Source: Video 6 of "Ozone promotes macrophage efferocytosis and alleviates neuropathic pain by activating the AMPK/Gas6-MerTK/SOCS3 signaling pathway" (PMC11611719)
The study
The authors use a mouse nerve-injury model and cultured mouse bone marrow-derived macrophages (BMDMs) to test whether ozone affects the uptake of apoptotic cells, and whether AMPK signalling is involved. BMDMs are given LPS (1 μg/ml, 6 h) as an inflammation model.

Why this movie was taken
It is the condition labelled "AICAR", an AMPK activator (300 μM, 15 min pretreatment). The label does not say whether LPS or ozone was also given; LPS is likely, ozone is unsure. Apoptotic mouse neutrophils (UV-irradiated for 15 min) labelled with BCECF, a green dye whose fluorescence also falls at acidic pH, were added to the BMDMs, which are not said to carry a label. Single panel from a live-cell workstation: green fluorescence over a grey image that appears to be transmitted light. A white arrow is drawn on the image. 106 frames; no clock, frame interval or scale bar is given.

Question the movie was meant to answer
How do macrophages treated with AICAR behave towards the green-labelled apoptotic neutrophils over time, and are any neutrophils taken up?

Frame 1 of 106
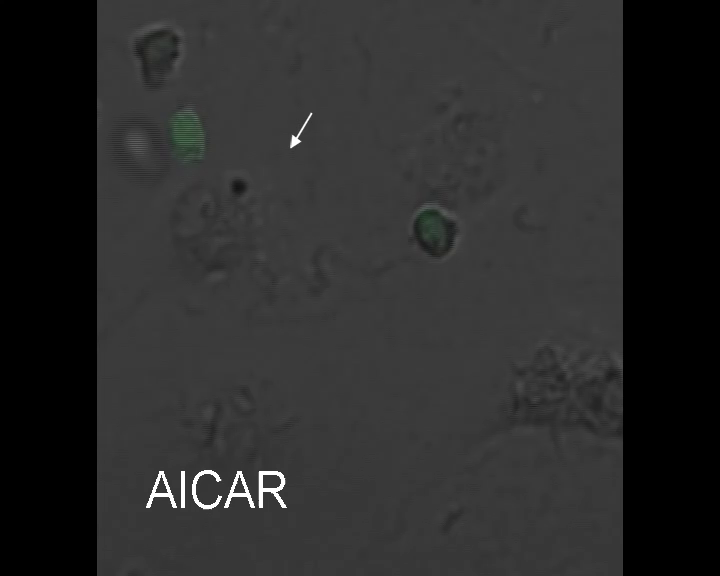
The system is efferocytosis, the clearance of dying cells by macrophages. Bone marrow-derived macrophages lie spread so thinly on the dish that transmitted light shows little more than their granular, vesicle-rich centres and faint ruffled margins; their prey are small, compact, UV-killed neutrophils loaded with BCECF. From other work, apoptotic cells expose phosphatidylserine, macrophage receptors bind it directly or through bridging proteins, and Rac-driven actin pushes a cup around the corpse, which then sits in a phagosome that acidifies. AICAR is converted in cells to the AMP mimic ZMP, which activates AMPK; the experiment asks how macrophages so treated handle this prey.

At the start, no uptake is evident. One BCECF-positive neutrophil, round and sharply bounded, sits at the edge of a spread macrophage, close enough to be touching it, but a flat image cannot separate contact from attachment. A second labelled body lies just beyond another macrophage and lacks a crisp outline, so it is probably out of focus, perhaps still settling. A dark, shrunken cell nearby carries almost no BCECF signal and may be a corpse that has leaked its dye. Later dimming could therefore mean phagosomal acidification, but also leakage, bleaching or focus drift, so engulfment needs to be seen in the macrophage's own movement.

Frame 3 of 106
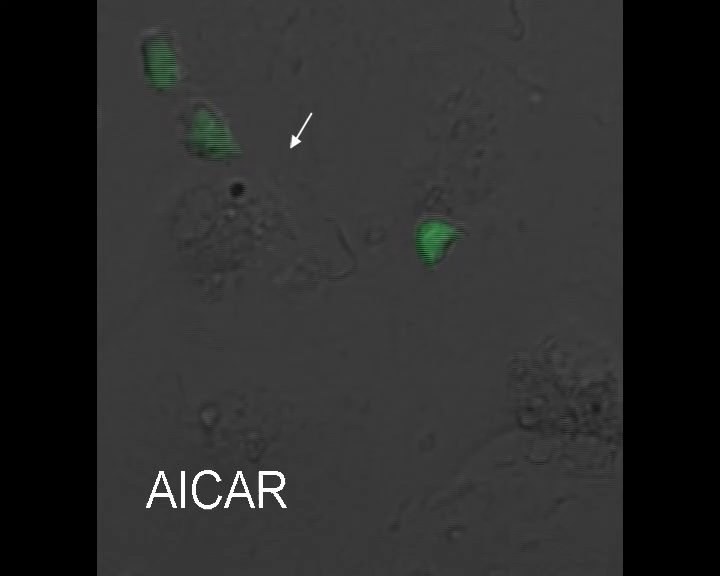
The neutrophils are arriving and attaching, but none has been taken up. The second BCECF-positive cell has probably finished settling: the blurred body beside its label disappeared, and a sharply outlined neutrophil now lies there, just outside the nearby macrophage. It then goes from rounded to pointed toward that macrophage, and the neutrophil at the other macrophage's edge also becomes angular. Adhesion and spreading could do this, as could a tug from thin macrophage membrane. These neutrophils may also still be able to change shape, since in other work apoptosis takes hours to unfold after UV.

The nearby macrophage remains active, with a curved ruffle at its margin facing the gap between the two cells, which suggests actin-driven membrane probing rather than a phagocytic cup.

The dark cell I suggested had leaked its dye is in fact BCECF-positive. All three neutrophils brighten together, too abruptly and uniformly for a pH change in each, so focus or acquisition is the likelier cause.

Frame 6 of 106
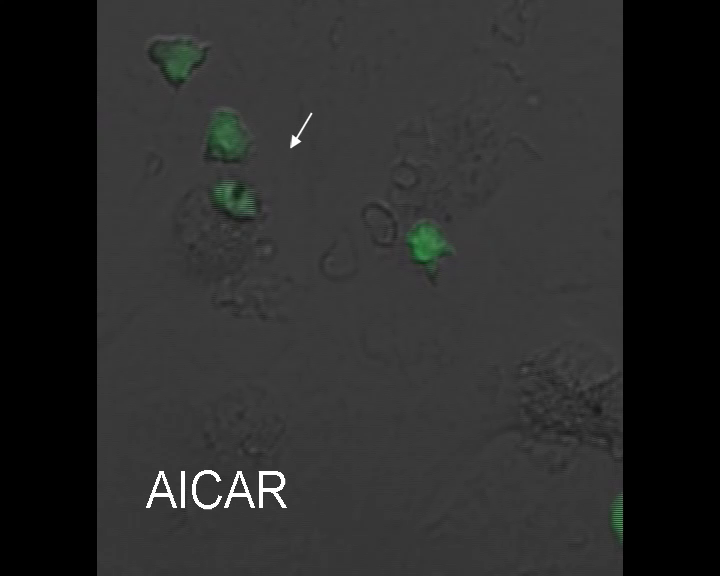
A third neutrophil has reached the left-hand macrophage, but this looks like landing rather than uptake. A rounded, almost unlabelled cell first touches the macrophage's upper margin beside the dark body, then lifts into a blur, and finally a BCECF-positive cell overlies the same margin; it is probably one cell bouncing on and off its host before settling. The dark gap in its label matches a dark body already on the macrophage, so it need not be a vacuole or a phagocytic cup. Near the field's edge, floating cells appear with label in some frames and one blurred cell without it; they may not be the same cell, but they fit a signal that depends on focal height.

The resting neutrophils remain outside and keep changing shape. The one above the macrophage loses its point, rounds up, then turns angular while shifting slightly, and the one beside the other macrophage grows several spiky projections. This weakens my idea of a macrophage tug and favours surviving actin activity or early apoptotic deformation.

The macrophages keep probing: the persistent ruffle curls into a loop, and ring-shaped membrane folds appear near the second macrophage, possibly macropinocytic, with no corpse inside.

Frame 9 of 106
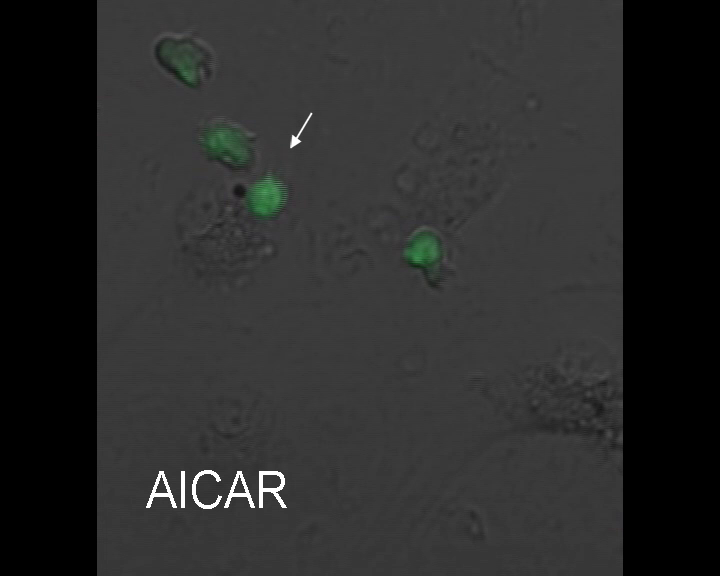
The newest neutrophil has not been captured: it rocks to either side of the dark body on the left-hand macrophage, then slips across the upper margin, a net shift of about one cell width, and ends up as a round, brightly BCECF-loaded cell at the macrophage's edge. The dark body stays behind on the macrophage, now uncovered, which supports my reading that it was not a vacuole or cup. A corpse held in a closed cup should move with its host, so this one was at most weakly tethered. Its own crawling, rolling or medium flow could each have moved it. The two profiles seen together midway are one cell at two successive moments, because each video frame interleaves two.

The other neutrophils still deform outside the macrophages. The spiky one withdraws most of its projections and keeps a single dim tail, probably too thin to hold much dye, while the one above the left macrophage elongates and tilts. Such reversible changes again favour residual actin-driven motility.

The macrophages' loops and rings flatten and fade, having enclosed no labelled prey, which fits transient ruffling, though focus contributes.

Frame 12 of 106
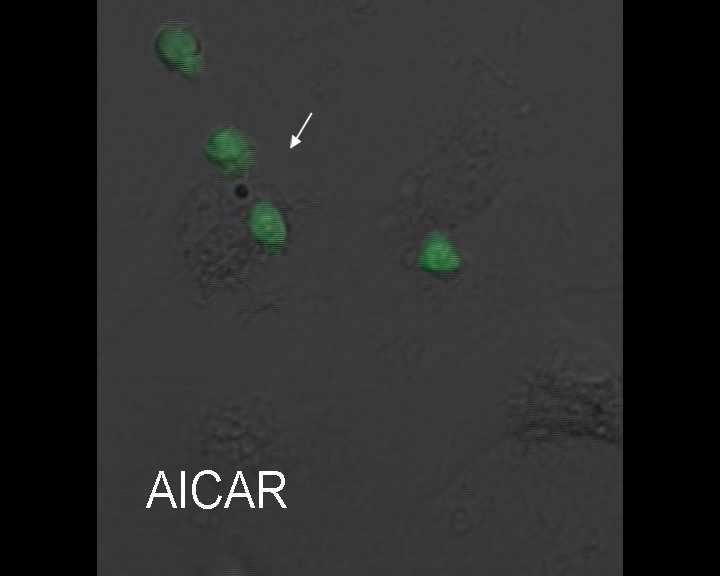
The newest neutrophil is still travelling over the left-hand macrophage rather than being swallowed. It leaves the dark body's side, moves about two-thirds of a cell length down the macrophage's flank and goes from round to a smooth oval along its path. The dark body stays put, so the neutrophil is moving relative to its host. Its turn from the earlier sideways slip, while its neighbours shift little, makes medium flow less likely. Residual crawling is probable, but rearward actin flow beneath the macrophage membrane could also carry a bound corpse this way. It keeps its BCECF signal and no cup closes around it, so I see no sign of an acidified phagosome.

The neutrophil at the other macrophage loses its tail and becomes roughly triangular, still outside. The left macrophage shows fine folds at its lower margin, away from the prey, consistent with ruffling not aimed at this corpse. The two upper neutrophils brighten together, which again suggests focus rather than pH.

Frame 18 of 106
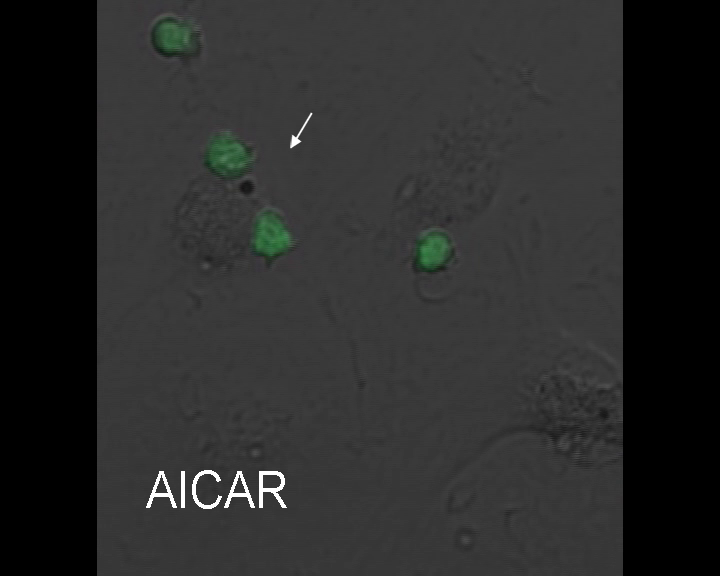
The left-hand macrophage now has a neutrophil that has nearly stopped at its flank, but it has not taken it in. After its earlier travel, this corpse shifts by only a fraction of a cell length, broadens from oval to roughly triangular, then ends with a short spike. Slower movement with continued shape change suggests firmer adhesion, probably with some residual actin activity in the neutrophil. Its BCECF signal persists and no macrophage membrane visibly closes around it.

The neutrophil at the other macrophage draws in its corners and rounds up, and a thin-walled, unlabelled loop appears against its outer side. A neutrophil bleb filled with cytosol should carry BCECF, so a macrophage membrane fold is more likely, though a very thin bleb could look empty. Having only just appeared, the loop is not yet evidence of a cup.

The left macrophage's granular centre looks more compact, and faint folds come and go between the cells, so AICAR-treated macrophages still ruffle actively.

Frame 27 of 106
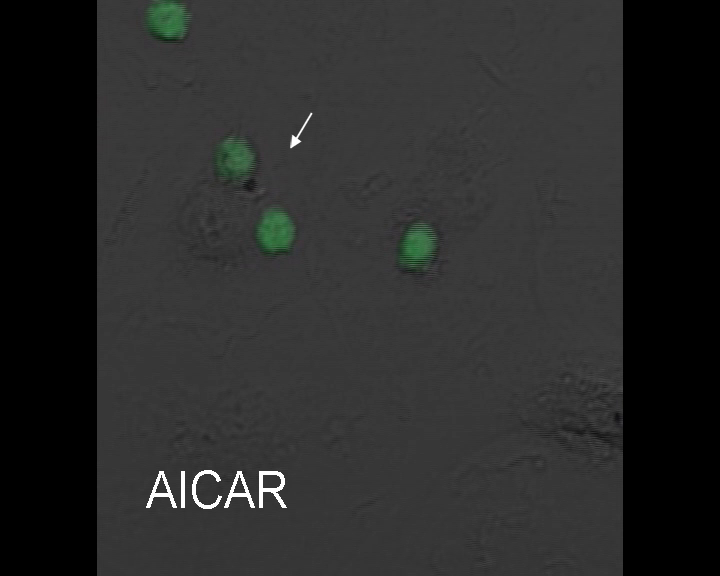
The AICAR-treated macrophages are still holding or touching neutrophils at their margins without taking them in. The thin loop beside the neutrophil at the second macrophage shrinks to a small ring and is gone by the end, while the neutrophil itself slides about half a cell width along the macrophage edge. A phagocytic cup should have spread over the corpse, so this was a transient membrane fold or a retracting bleb.

The neutrophil at the left macrophage's flank loses its corners and spike, narrows to an oval, then rounds up almost in place. It therefore stays put while its cortex continues to remodel, which fits adhesion with residual actomyosin contraction.

The neutrophil above it becomes dimmer and patchier in BCECF than its neighbours while shifting slightly toward the dark body. With no membrane closing around it, dye leakage or a different focal height is likelier than phagosomal acidification. The macrophages' granules and ruffles all fade together, probably through focus, so thin cups could be missed now.

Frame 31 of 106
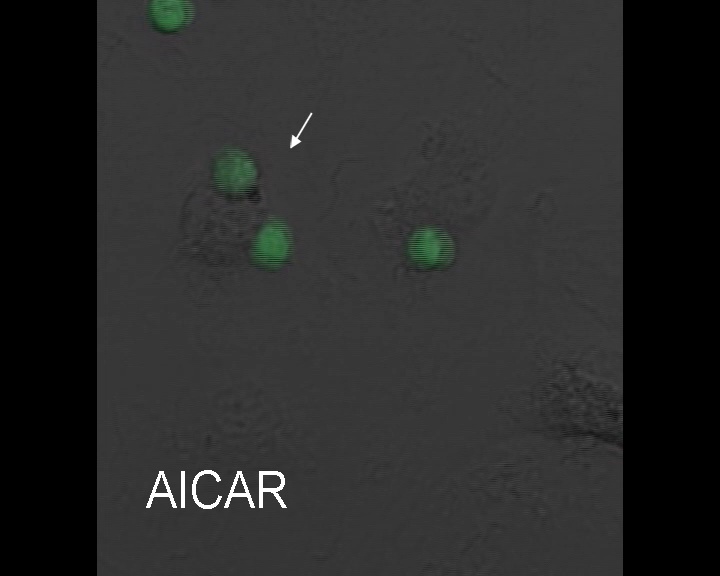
The left-hand macrophage now seems to hold its two neutrophils more firmly. Both corpses and the small dark body shift the same way together, by about a third of a cell width and mostly late in the interval, while the distant upper neutrophil drifts the opposite way. That argues against stage movement and suggests shared tethering to one cell, moved by the host's crawling or by flow of its cortex. The upper corpse overlaps the macrophage slightly more, but no cup is visible, so uptake is unproven.

That corpse stays dim and grainy in BCECF even when its outline is crisp, so focus alone no longer explains it well. Leaked dye is likely, and local acidification cannot be excluded. The flank neutrophil briefly develops a flat, angular base, so its shape is still changing.

The second macrophage's neutrophil slides further along its margin, still bright and rounded. Thin, empty folds appear between the cells and vanish, consistent with continued ruffling that captures nothing.

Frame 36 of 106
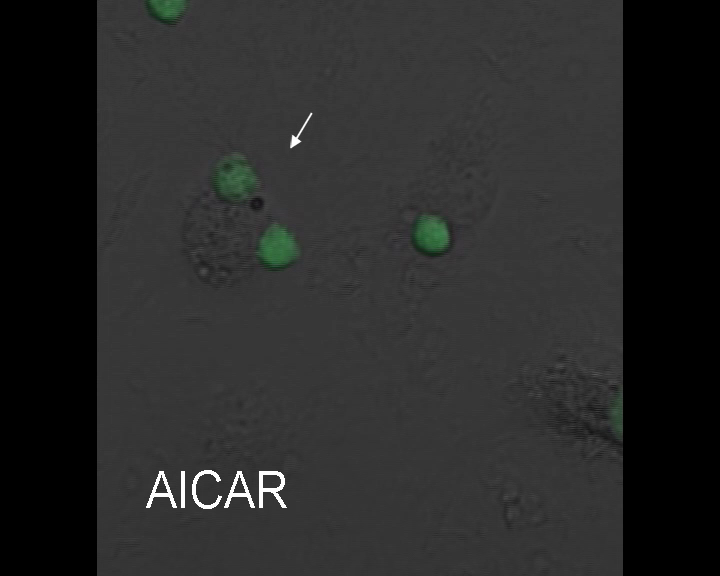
The macrophages still hold neutrophils at their margins, and no uptake is visible. The neutrophil at the second macrophage shifts about a third of a cell width toward its host's granular body, staying round and brightly BCECF-loaded. Granular folds form just behind it and then fade, which suggests active membrane remodelling around the contact, but none wraps the corpse. Host traction, or the neutrophil's own residual motility, could move it.

On the left macrophage, the flank neutrophil alternates between angular and rounded and ends with a blunt point, so its cortex is probably still active. A faint fold reaches its outer side and is then lost. The dim upper corpse now shows small BCECF-poor spots within a crisp outline. That fits vacuolation and dye loss in a dying cell; uniform phagosomal acidification would more likely dim it evenly, though it is not ruled out.

Another BCECF-positive cell appears beside the dark, granular macrophage at the field's edge, too cut off to tell contact from uptake.

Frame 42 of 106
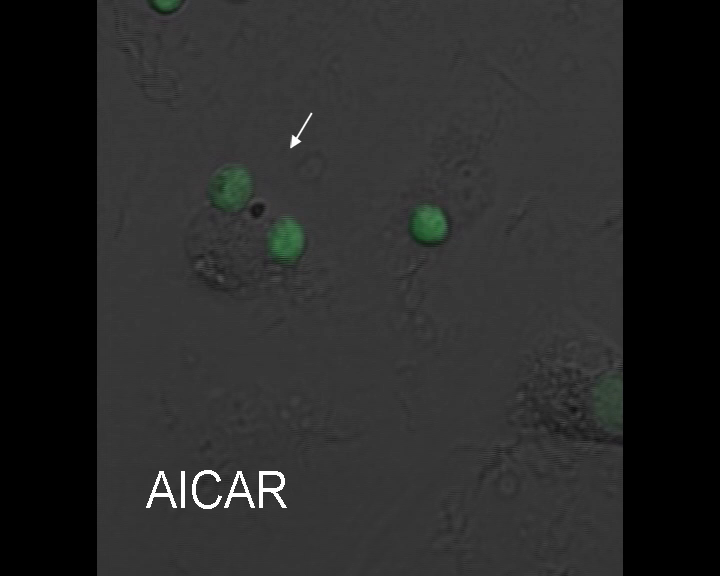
The macrophage at the field's edge now offers the best candidate for uptake so far. As it advances into view, its dim BCECF-positive corpse moves in with it by about the same distance and sits among the host's granules, lacking the sharp dark rim of the free neutrophils. This fits a corpse inside a phagosome, perhaps acidifying, but it was already dim when first seen and no cup was witnessed. A corpse above or below the macrophage, out of focus, would look similar.

On the left macrophage, the two neutrophils no longer move together. The upper corpse and dark body shift slightly toward the host's centre, while the flank neutrophil rounds up, then becomes oval and edges outward by about a quarter of its width. This weakens my claim that both were firmly tethered; the flank one is probably loosely attached and still contractile. The second macrophage's neutrophil creeps further toward its host, bright and unenclosed.

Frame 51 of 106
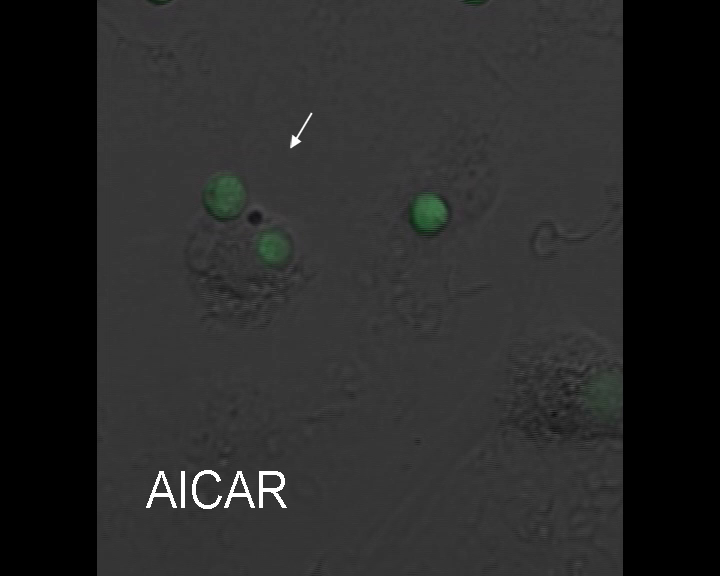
The left-hand macrophage is probably engulfing its flank neutrophil, the strongest case for uptake so far. Around frame 45 the corpse shortens from oval to a smaller, round body and shifts inward by about a third of its width, while a thick dark arc appears along its outer side, flush with the host border. This fits an actin cup closing, with host membrane compacting the corpse. By frame 48 the corpse's BCECF has fallen by almost half from its frame 44 level, and the arc has thinned to a faint ring with granules gathered just beneath it; the signal then stays nearly level. The second macrophage's neutrophil loses almost nothing over the same frames, so bleaching or a field-wide focus change cannot explain the drop. Early phagosomal acidification is likely, which in other work can begin within minutes of engulfment (PMC9184625), though a local change in height or dye leakage could contribute. My reading of loose attachment was probably wrong, or adhesion strengthened quickly.

The upper corpse stays rimmed and outside as it shifts slightly along the host with the dark body. The edge macrophage's dim corpse again moves inward with its host, supporting internalization there. A long, curled membrane fold near the edge of the field holds no prey.

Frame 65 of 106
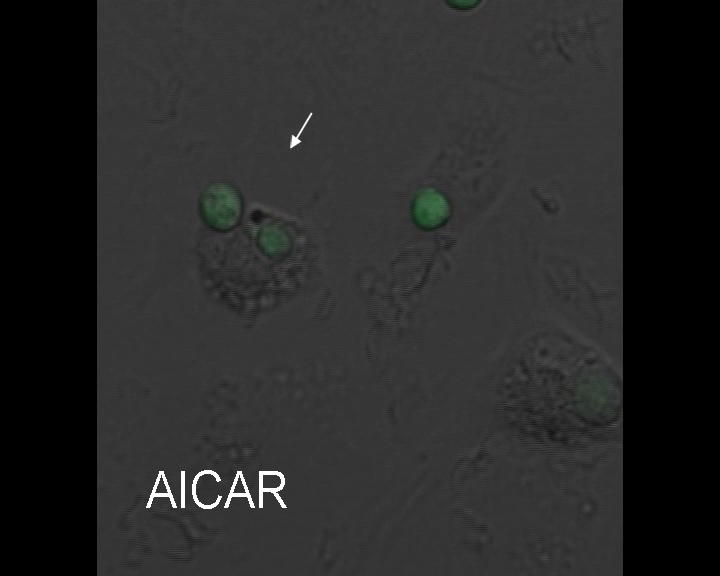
The left-hand macrophage has very probably enclosed the flank neutrophil, and its phagosome is likely acidifying. The corpse is now ringed by host cytoplasm, with granules and a clearer host border on its outer side, and its BCECF signal falls further and turns grainy while the second macrophage's free neutrophil stays bright. Leakage or digestion could add to the dimming. A small BCECF-positive nub grows from the corpse toward the dark body and then persists as a faint spot, perhaps a pinched-off fragment or a bleb squeezed by the phagosome. The dark body changes from round to pointed along the host margin, suggesting membrane tension there.

The upper corpse remains outside, rimmed and mottled, so this host has taken up one attached neutrophil but not the other. The edge macrophage's corpse, now almost fully in view, is dim and bordered by host granules and membrane, strengthening internalization there.

Near the second macrophage, folds form empty loops that reach toward its neutrophil without wrapping it.

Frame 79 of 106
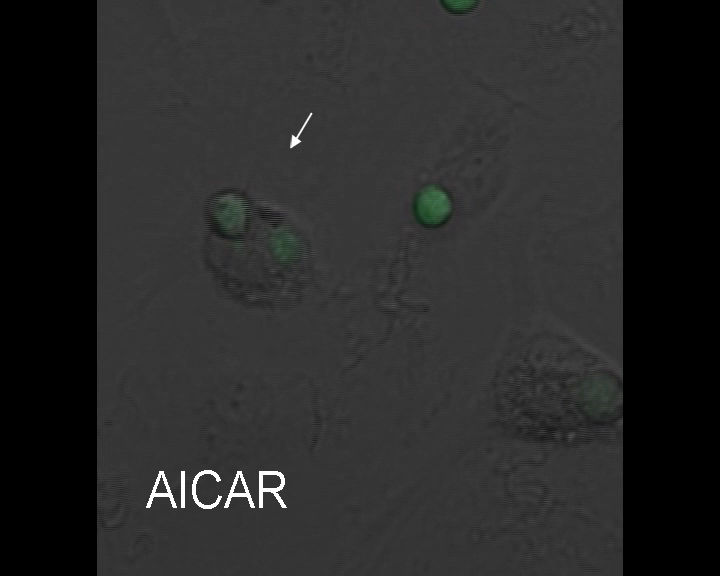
The left-hand macrophage appears to be processing one corpse while drawing the second closer. A small BCECF-positive body appears among its granules midway through the interval, apart from the enclosed flank corpse, and lies below the upper corpse for about the last eight frames. It is probably a corpse fragment in its own vesicle, either pinched from a phagosome or separately ingested, although its origin is not seen.

The upper corpse shrinks slightly and shifts inward over the host. Its BCECF falls by about 40% while the second macrophage's free neutrophil loses only about 5%, and its rim becomes thicker and darker around a brighter centre. A cup starting to surround it, dye loss from a dying cell, or a corpse lifted out of focus could each do this, and no closure is visible. The dark body looks stretched at the end, because two successive moments are interleaved there.

The enclosed flank corpse brightens somewhat before dimming again, so my account of steadily progressing acidification was too simple; focus probably contributes. The edge macrophage retains its dim corpse, while the second macrophage's neutrophil stays bright and unenclosed beside short-lived, empty membrane loops.

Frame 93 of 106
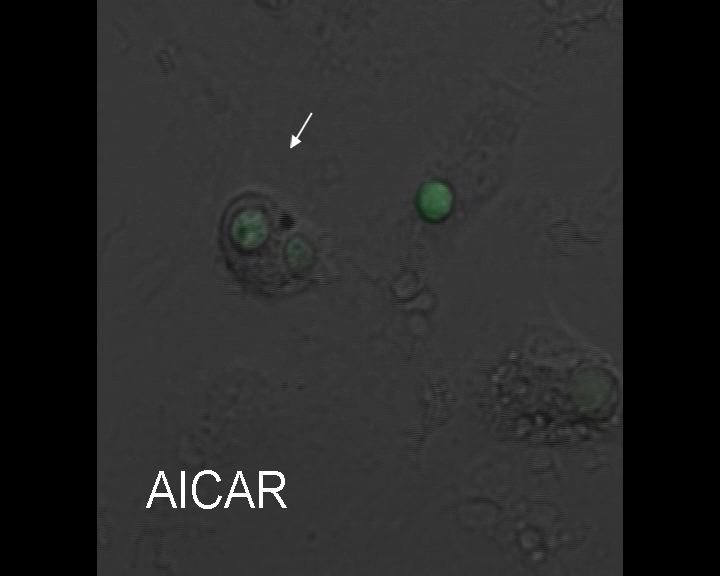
The left-hand macrophage has very probably engulfed its second neutrophil, the upper corpse I had left outside. The corpse first bulges from the host margin inside a thick dark rim, then from about frame 89 moves inward while a host border extends around its outer side. It ends with a layer of cytoplasm between it and that border, as expected when an actin-driven cup advances and closes, although a flat image cannot show the seal. The host becomes rounder and more sharply edged, perhaps because the cup draws on its spread membrane.

This corpse's BCECF more than halves while it bulges, reaching a low near frames 88 and 89, then rises almost threefold as the border closes round it, ending slightly above its starting level. Dye does not return after leaking, so the dip and rebound are best read as the corpse standing high above the dish and then being drawn down into focus; acidification is not yet evident. The flank corpse shrinks and loses about half its signal in the last few frames, just as the upper one brightens. Further processing could do this, but the opposite timing suggests that the host's changing height also moves the two corpses in and out of focus.

The small labelled body beneath the upper corpse is soon lost, so my fragment interpretation was weak. The dark body regains its round shape. The second macrophage's neutrophil stays bright and unenclosed, while nearby loops remain empty.

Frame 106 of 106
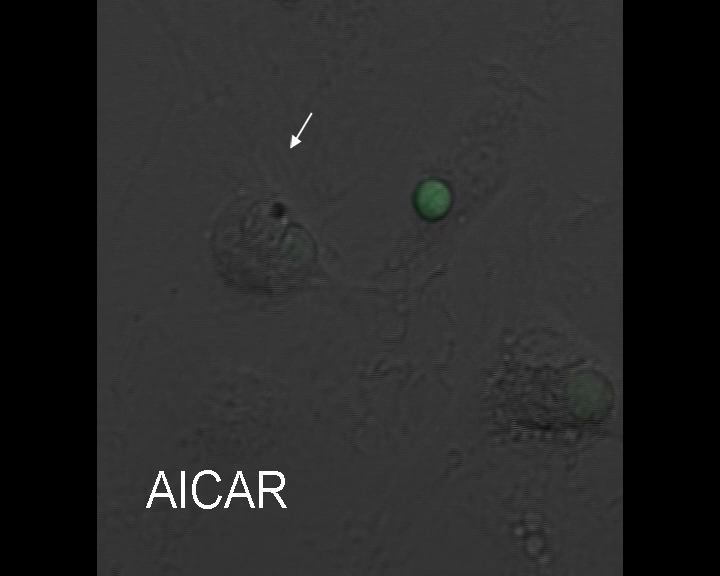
The left-hand macrophage now loses the BCECF signal of both engulfed corpses, one after the other and abruptly. The upper one is steady to frame 98; its label then spreads over a slightly wider area while fading, and is gone by frame 102. No corpse leaves, and a faint, granular round outline remains close to its place, probably the emptied corpse or its phagosome, though it could be the host nucleus. The flank corpse swells slightly and doubles in brightness over the same frames, then loses over 80% of its signal in one frame, between 104 and 105, while its outline stays.

Such sudden, separate losses, beside a second neutrophil that hardly changes, fit each corpse's own membrane giving way inside its phagosome, so that the dye spreads, meets acid or escapes. In C. elegans, the contents of an engulfed corpse likewise disperse through the phagolysosome once the corpse membrane breaks (PMC11581207). I am guessing at that step here, since nothing reports membrane rupture. Slow proton pumping alone should dim a corpse more gradually. Focus also contributes: the host loses its sharp, rounded border as if re-spreading after engulfment, which probably explains the flank corpse's rebound. A faint strand beside the host may be a thin process.

The edge macrophage keeps its dim corpse; the second never engulfs its neutrophil. AICAR-treated macrophages can therefore probably take up apoptotic neutrophils, but this movie alone cannot show that AMPK increases uptake.

